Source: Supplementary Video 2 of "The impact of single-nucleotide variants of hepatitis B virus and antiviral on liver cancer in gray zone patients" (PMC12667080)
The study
The authors follow patients with chronic hepatitis B for liver cancer, and transfect the human liver cancer cell line Huh7 with plasmids carrying hepatitis B virus (HBV) genomes, wild-type or with variants in the pre-S/S region, to test effects on mitochondria, metabolism and calcium.

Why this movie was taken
It is one of nine live-cell movies comparing mitochondria in cells given empty vector, wild-type HBV or mutant HBV. This one is probably the wild-type genotype C clone TW1138. MitoTracker Red labels mitochondria (red). Single panel, fluorescence confocal time-lapse. The printed clock runs from 0 to 901 sec; the legend of Video 1 gives 50 frames at 2-min increments, which does not match this clock. Scale bar 10 µm.

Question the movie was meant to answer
What shape are the mitochondria in these cells, and how do they move and change over time?

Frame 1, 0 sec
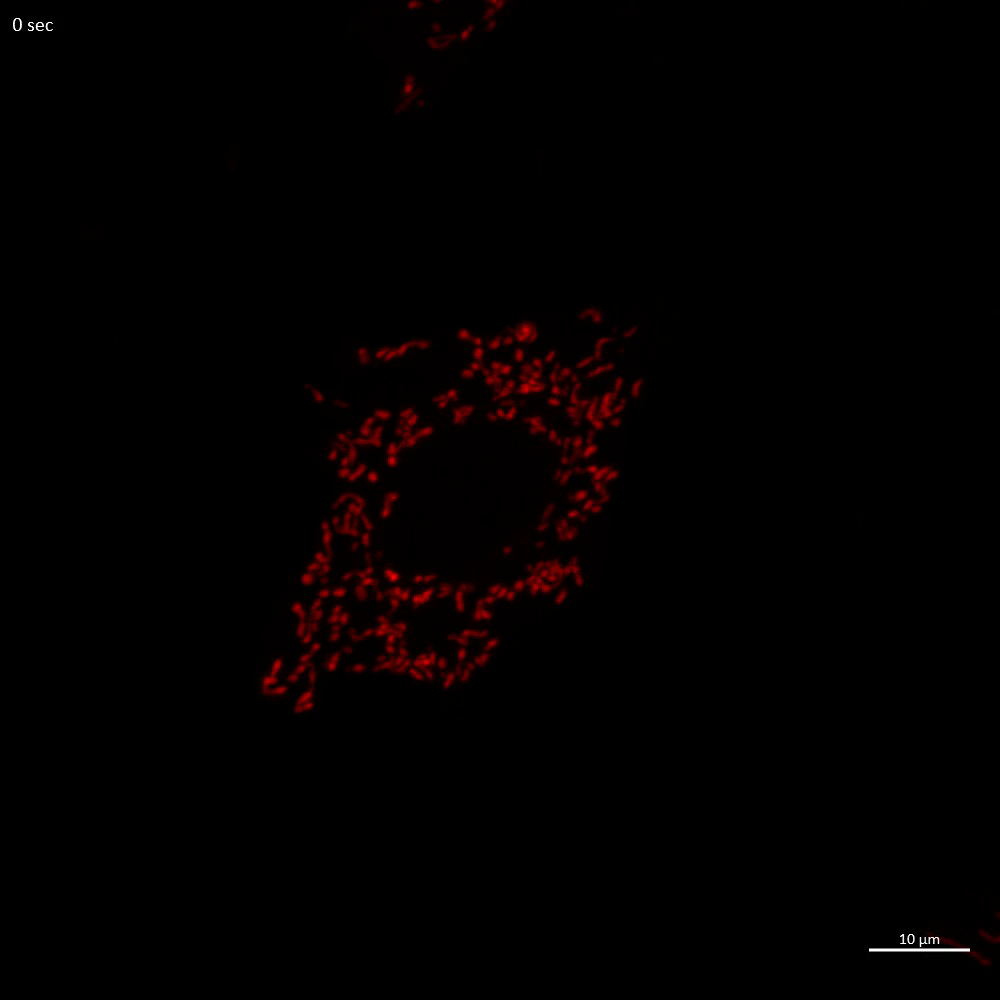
This is a Huh7 liver cancer cell whose mitochondria carry MitoTracker Red, a dye that generally enters mitochondria driven by their membrane potential. Mitochondria normally trade between two shapes: mitofusins and OPA1 fuse them into tubules, while Drp1 assembles around them, often at ER contacts, and cuts them. Kinesin and dynein carry them along microtubules. HBV can push on this balance. In Huh7 cells expressing a wild-type HBV genome, other workers saw tubular mitochondria become fragmented, with HBx acting through Drp1 (PMC3855539); how strongly HBx does this depends on viral genotype (PMC11092329). Mutant large surface protein can also release calcium from the ER (PMC5029631), which might reach mitochondria. The movie tests which shape and motion prevail, probably with wild-type HBV; nothing here marks the virus, so this cell's expression of it cannot be confirmed.

At the start, the population is mostly fragmented. Separate rods and dots, many about 1–2 µm long, surround the unlabelled nucleus and crowd into the cytoplasm at opposite ends of the cell. A few longer tubules persist near the periphery, and some mitochondria near the nucleus curl into loops, so elongation is not abolished. The discrete labelling suggests that the mitochondria were polarized enough to load dye. Fission outpacing fusion would explain this state, but one frame cannot show rates or blame HBV, and a thin confocal section can make a tubule leaving the plane look broken.

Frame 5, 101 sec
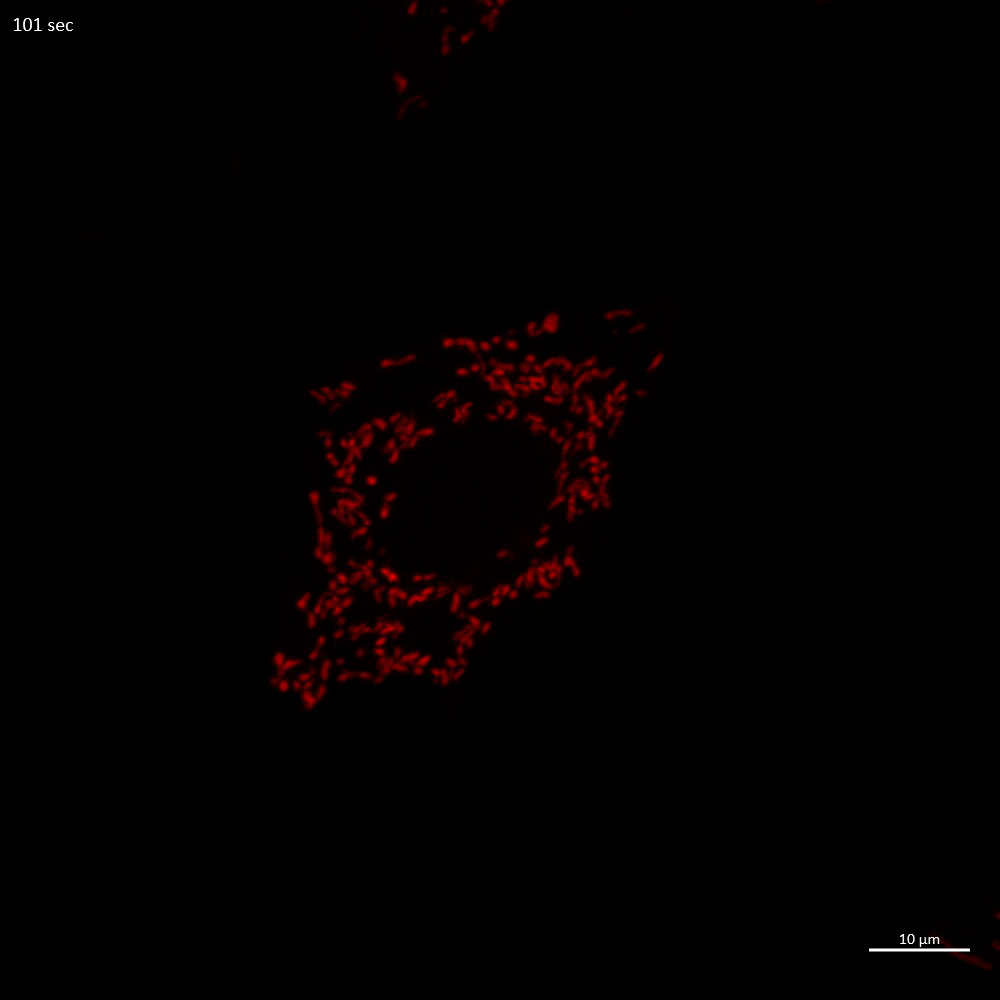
The mitochondria are being moved and reshaped on different schedules in different parts of the cell. Several rods and dots hugging the nucleus barely shift, including a short rod beside its edge, so the rearrangement farther out is not whole-cell drift. Those still organelles are probably tethered, perhaps to ER or cytoskeleton.

Toward one tip, a bright clump and a curled mitochondrion along the cell margin each move about 2–2.5 µm tipward in 101 sec, roughly 0.02 µm/s. On the same margin, nearer the opposite flank, a small group slides about 4 µm the other way, roughly 0.04 µm/s. Motor-driven runs are usually faster, so this could be intermittent transport by kinesin and dynein or drag by the moving cytoskeleton. At the opposite, crowded tip, two mitochondrial arms draw together into a compact group.

The population remains mostly fragmented, yet by 51–101 sec a thread about 6–7 µm long lies along one flank, and curved tubules appear in the crowded cytoplasm beyond the nucleus. Fusion could produce these, but so could rods aligning end to end or tubules entering the focal plane; 50-sec sampling cannot resolve individual fusion or fission events.

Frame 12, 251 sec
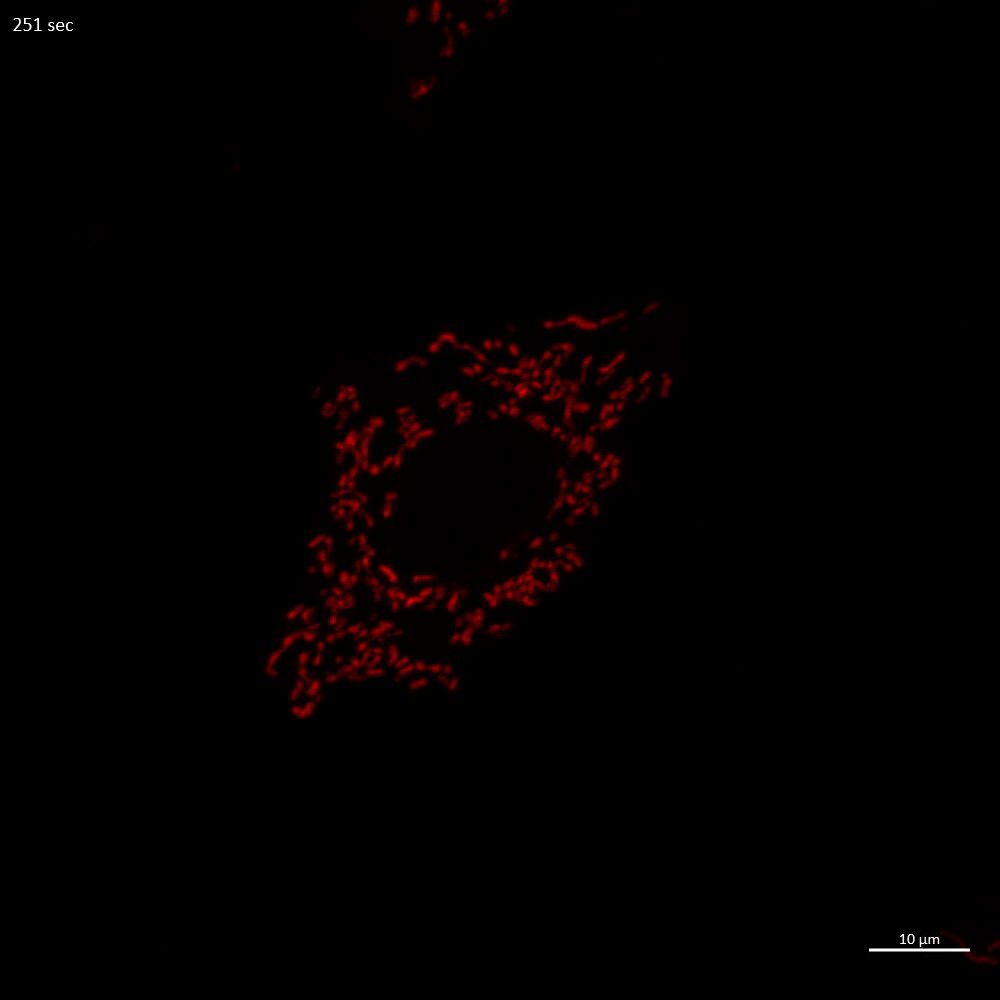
The mitochondria are changing length mainly by folding and unfolding, while the population stays fragmented. Along the cell margin, a compact mitochondrial clump opens progressively into a wavy thread about 5 µm long, nearly aligned end to end with the next segment. Motors pulling one end along a microtubule could straighten it this way without fusion, though fusion of neighbouring pieces remains possible.

Not every mitochondrion is short. Farther along the same margin, one runs as a smooth, nearly unbroken tubule about 7 µm long at 201 sec, then arches and thins at a kink by 251 sec, which buckling or the start of a constriction could produce.

The crowded tip shows that compaction is reversible: the group stays bunched until about 151 sec, then spreads again into two arms, one a curved tubule. Conversely, the long flank thread is already replaced by short, curled pieces by 151 sec, so its elongation did not last. Coiling, fission or leaving the plane could explain its loss.

The short rod beside the nucleus still holds its place, strengthening the case for local tethering. Continued remodelling shows that fragmented mitochondria remain mobile, but does not identify HBV as the cause.

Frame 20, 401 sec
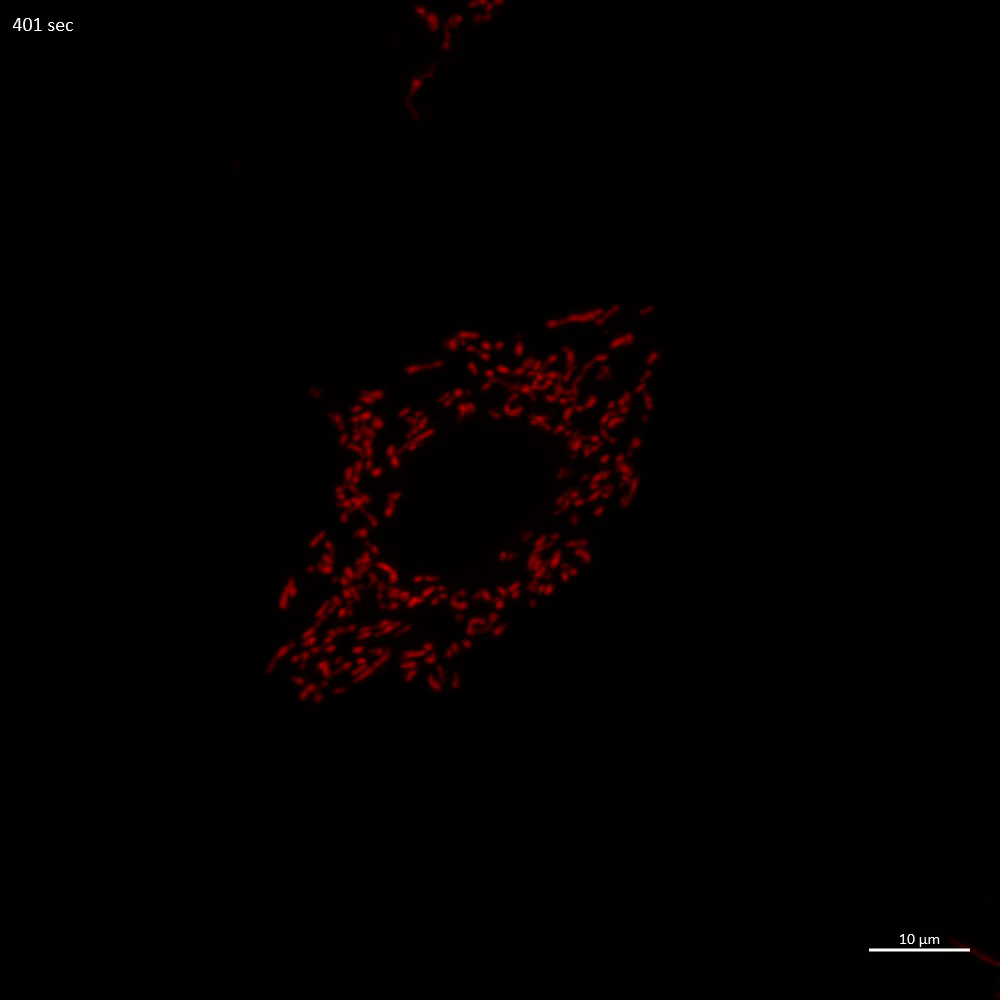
The cell is redistributing and aligning short mitochondria rather than joining them into a network. In the crowded tip, the two arms fold back and break up into separate rods by about 301–351 sec; by 401 sec many rods there lie roughly parallel. Shared microtubule tracks would probably align them this way. Fission could have shortened the arms, but folding or leaving the focal plane could too.

The kinked tubule on the margin gives this movie's best candidate for a fission. Its two halves are still joined by a thin bridge at 301 sec, but by 351 sec they end separately at the kink, and they stay apart at 401 sec. Drp1 constriction would fit, although nothing labels it and the bridge could have left the plane.

Towards the other tip, curled mitochondria open into a thin chain along the cell edge, its leading end moving about 2.5–3 µm tipward, which fits slow, intermittent pulling. The marginal thread appears to join its outer neighbour at 301–351 sec, about 8 µm in all, yet by 401 sec the pieces overlap side by side. That favours transient contact or sliding over stable fusion.

The rod beside the nucleus remains anchored. A neighbouring cell also unfolds a compact mitochondrion into a bent thread between 351 and 401 sec, so such remodelling is not unique to this cell.

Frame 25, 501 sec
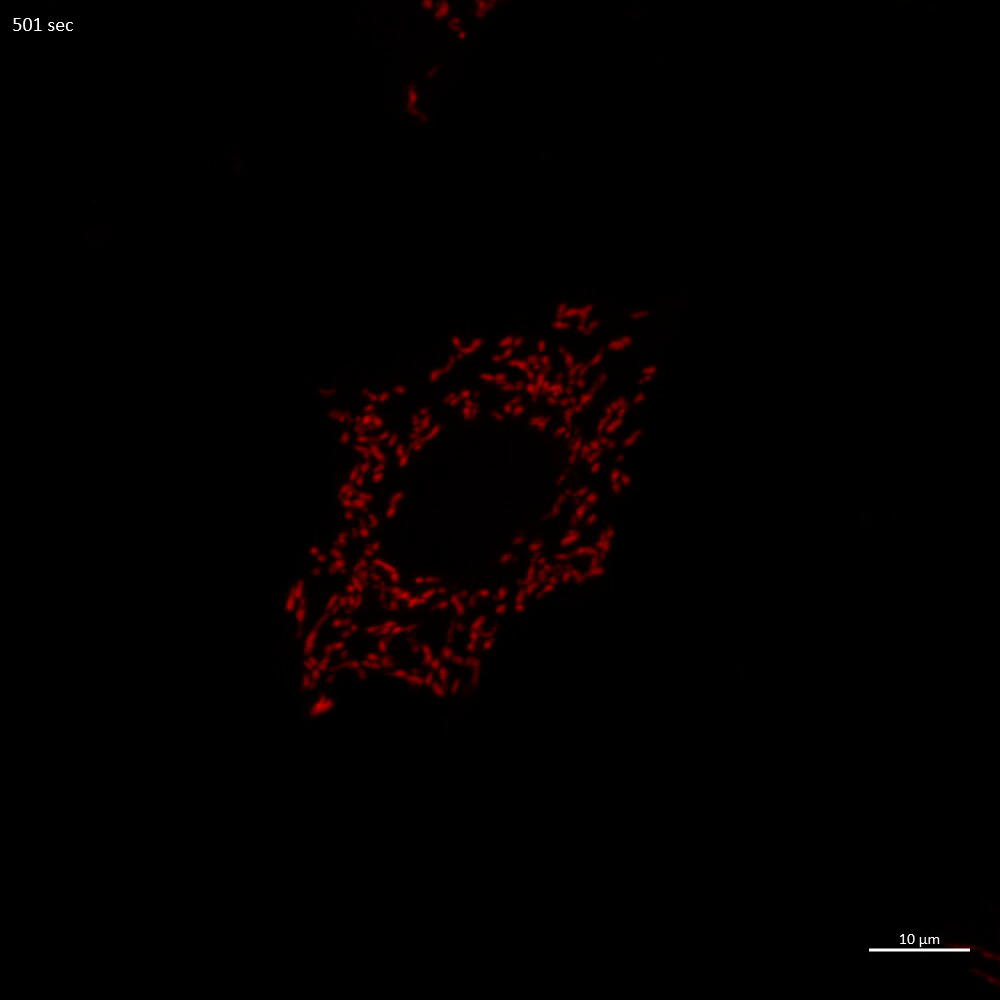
The cell is drawing in one side of its crowded tip rather than the whole tip. The outermost mitochondria along that side shift about 3 µm inward, mostly after 451 sec, while a compact clump at the corner beside them moves slightly outward. By 501 sec mitochondria line a concave border between two projecting corners. Actomyosin tension between adhesion sites often gives an edge this shape, but membrane and actin are unlabelled, and microtubule-based transport could also rearrange the organelles. The parallel rods are already less ordered by 451 sec, so shared tracks did not hold them for long.

Toward the other tip, extension also proves reversible. The marginal thread and its neighbour, about 7 µm from end to end at 401 sec, fold by 501 sec into a zigzag less than 5 µm across, and the nearby edge chain draws in from about 6 to 3–4 µm. Along one flank, mitochondria briefly form a chain at the margin, then gather into a hooked group nearer the crowded tip, consistent with transport along the edge.

The rod beside the nucleus stays put. The population remains fragmented, with no sustained network growth.

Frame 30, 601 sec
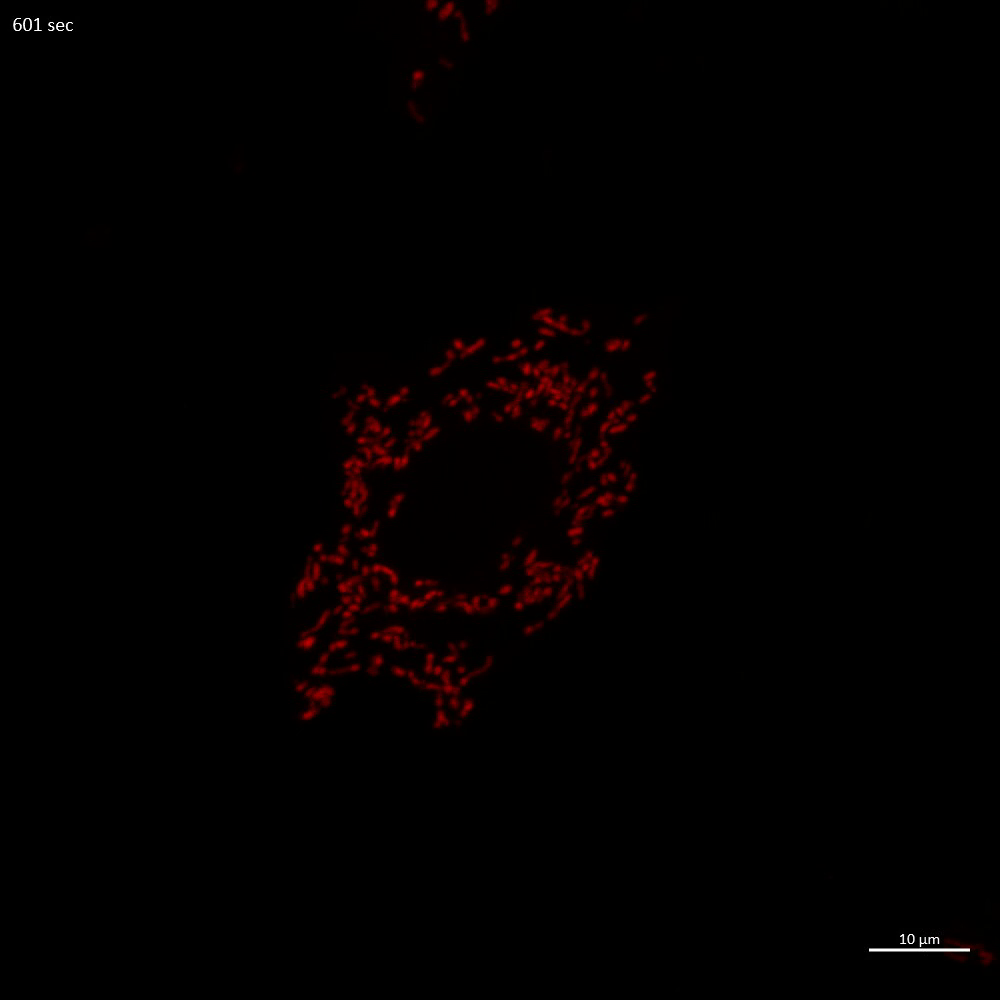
The cell is pushing or drawing mitochondria into one corner of the crowded tip while the concave border between the corners holds its place. Organelles in that corner shift about 3 µm outward by 551 sec, then advance no farther. Local protrusion with transport into it, or a shape change around fixed adhesions, would fit, though no membrane is labelled to decide.

Behind that corner, mitochondria thin out beside the nuclear row. A curved tubule there at 551 sec is replaced by a straighter, roughly 3 µm thread by 601 sec, probably by uncurling. Along the nearby flank, the hooked group loosens between 551 and 601 sec into a file of rods pointing toward the tip, as if following a shared track. Toward the other tip, the folded marginal thread packs into a pair of loops less than 4 µm across at 551 sec, then opens by 601 sec into a hooked thread more than 5 µm long. Repeated folding and unfolding therefore changes its apparent length without any need for fission or fusion.

The rod beside the nucleus remains anchored, and short, separate mitochondria still dominate, with no clear lasting fusion.

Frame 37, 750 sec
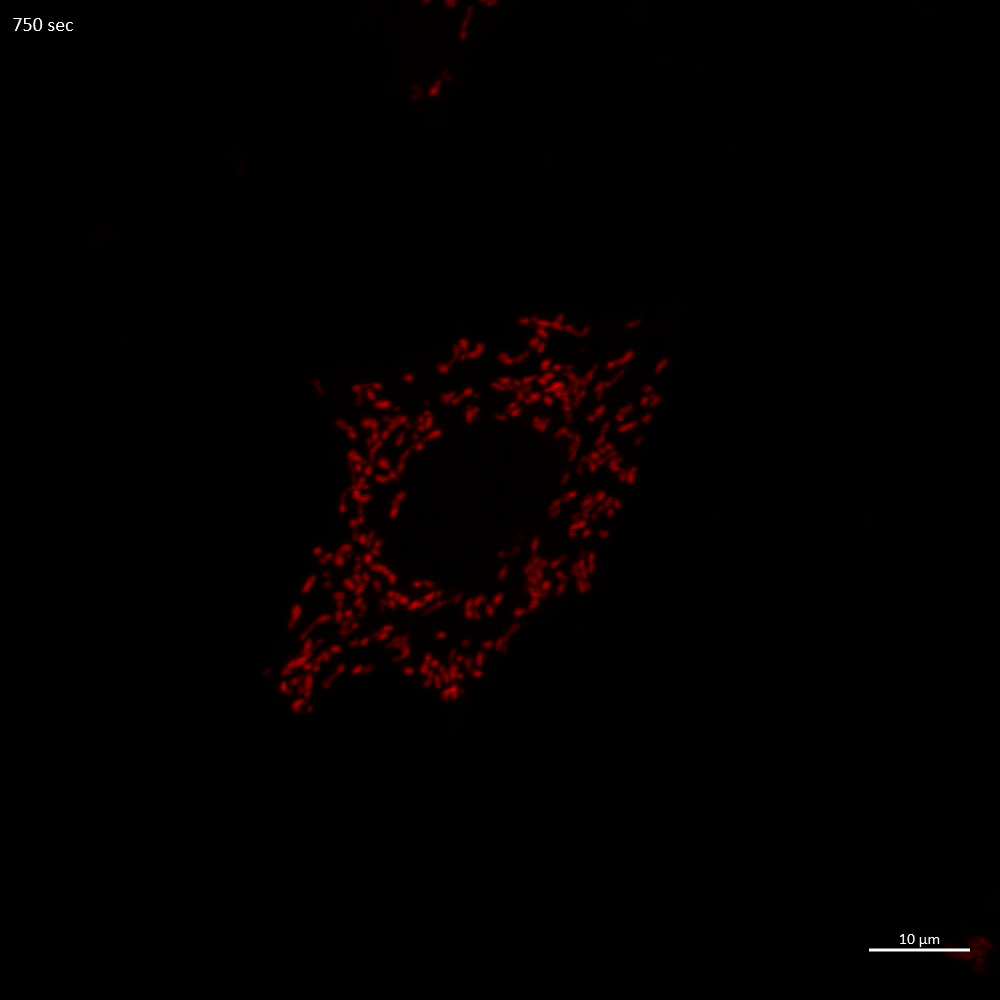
The cell is drawing mitochondria back from the corner they had entered, so that outward shift was temporary. Its outermost organelles retreat gradually by about 2.5 µm, roughly a third of it by 650 sec and half by 700 sec, and crowd into a tight group. Mitochondria in the other corner instead spread about 1.5 µm outward. Opposite movements argue against whole-cell drift and fit either local edge retraction or two-way kinesin and dynein transport; with no membrane or actin labelled, these cannot be separated.

The straight thread behind the retreating corner persists at 650 sec, then appears shorter by 700 sec. By 750 sec, short rods bridge the space between that corner and the flank, perhaps sharing a track. Toward the other tip, a mitochondrial hook stays curled until about 700 sec, then opens into a straight rod about 3 µm long, another length change explicable by unfolding without fusion.

Near the nucleus, where short rods and clusters lay at 601 sec, longer curved tubules take shape by 700–750 sec. End-to-end fusion, alignment of rods or tubules settling into the focal plane could each produce them. The short rod nearby remains anchored. Fragmentation still dominates overall, while mobility and dye signal persist, giving no sign of widespread depolarization.

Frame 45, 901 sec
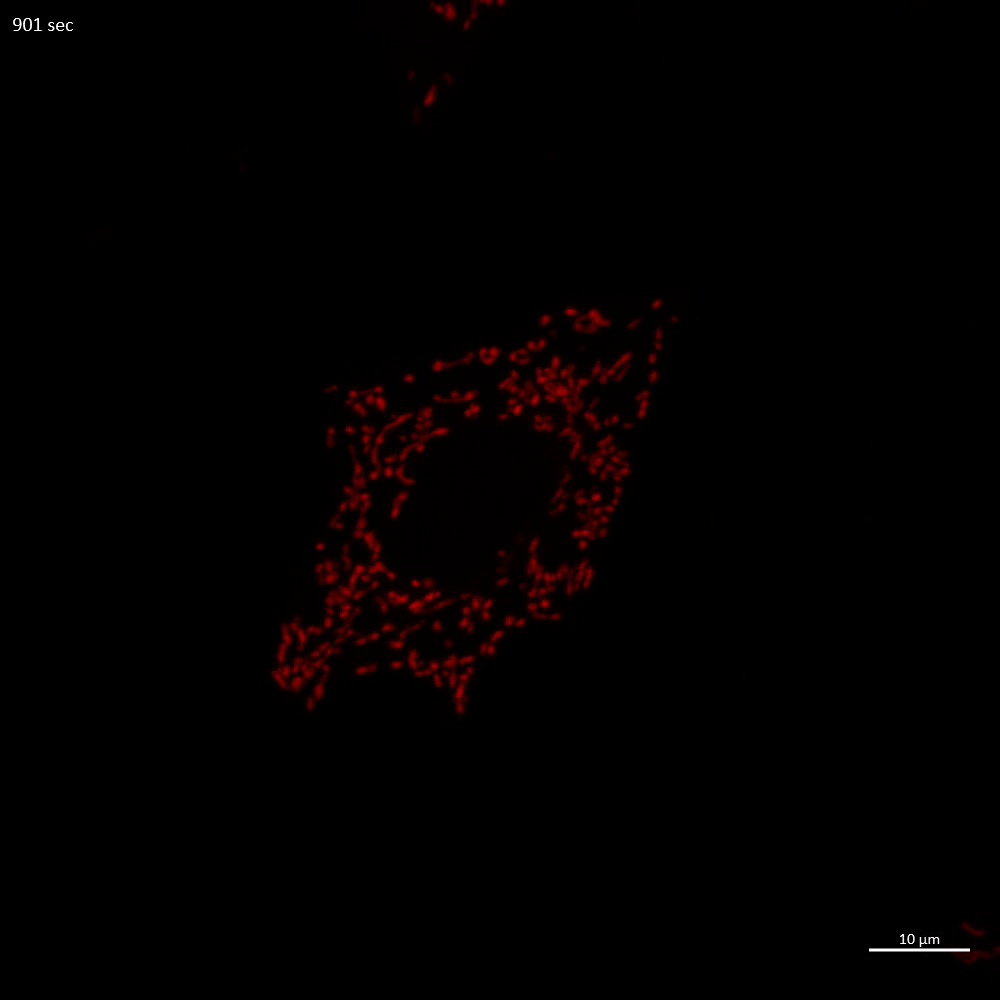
The cell is now stringing mitochondria into its narrow tips. At the end opposite the crowded tip, scattered rods line up along one edge by 850 sec, forming a file about 11 µm long by 901 sec that reaches roughly 6 µm beyond the earlier edge group. Gaps within it favour transport along a shared microtubule bundle over fusion. The tight group in the retreated corner likewise draws out into a thin file, a little over 1 µm outward and only after 850 sec, regaining about half of what it lost. In the other corner, rods move tipward along the margin and pack together.

The population's length does not change, but a few mitochondria near the nucleus do become long. By 800 sec one curved thread there runs about 8 µm, nearly unbroken, beside another about 6 µm long, and the longer one persists at 901 sec. Fusion would explain this, but closely aligned rods would look the same.

On the margin, a bent mitochondrion straightens into a bulb trailing a thin thread, and its hooked neighbour closes into a ring by 901 sec. Stretching or constriction could make the thread, but no separation is seen; the ring may be a curled tubule or an end-to-end fusion.

The rod beside the nucleus has stayed anchored throughout, drifting only about 1 µm. Most mitochondria remain short and separate yet mobile after 15 minutes.

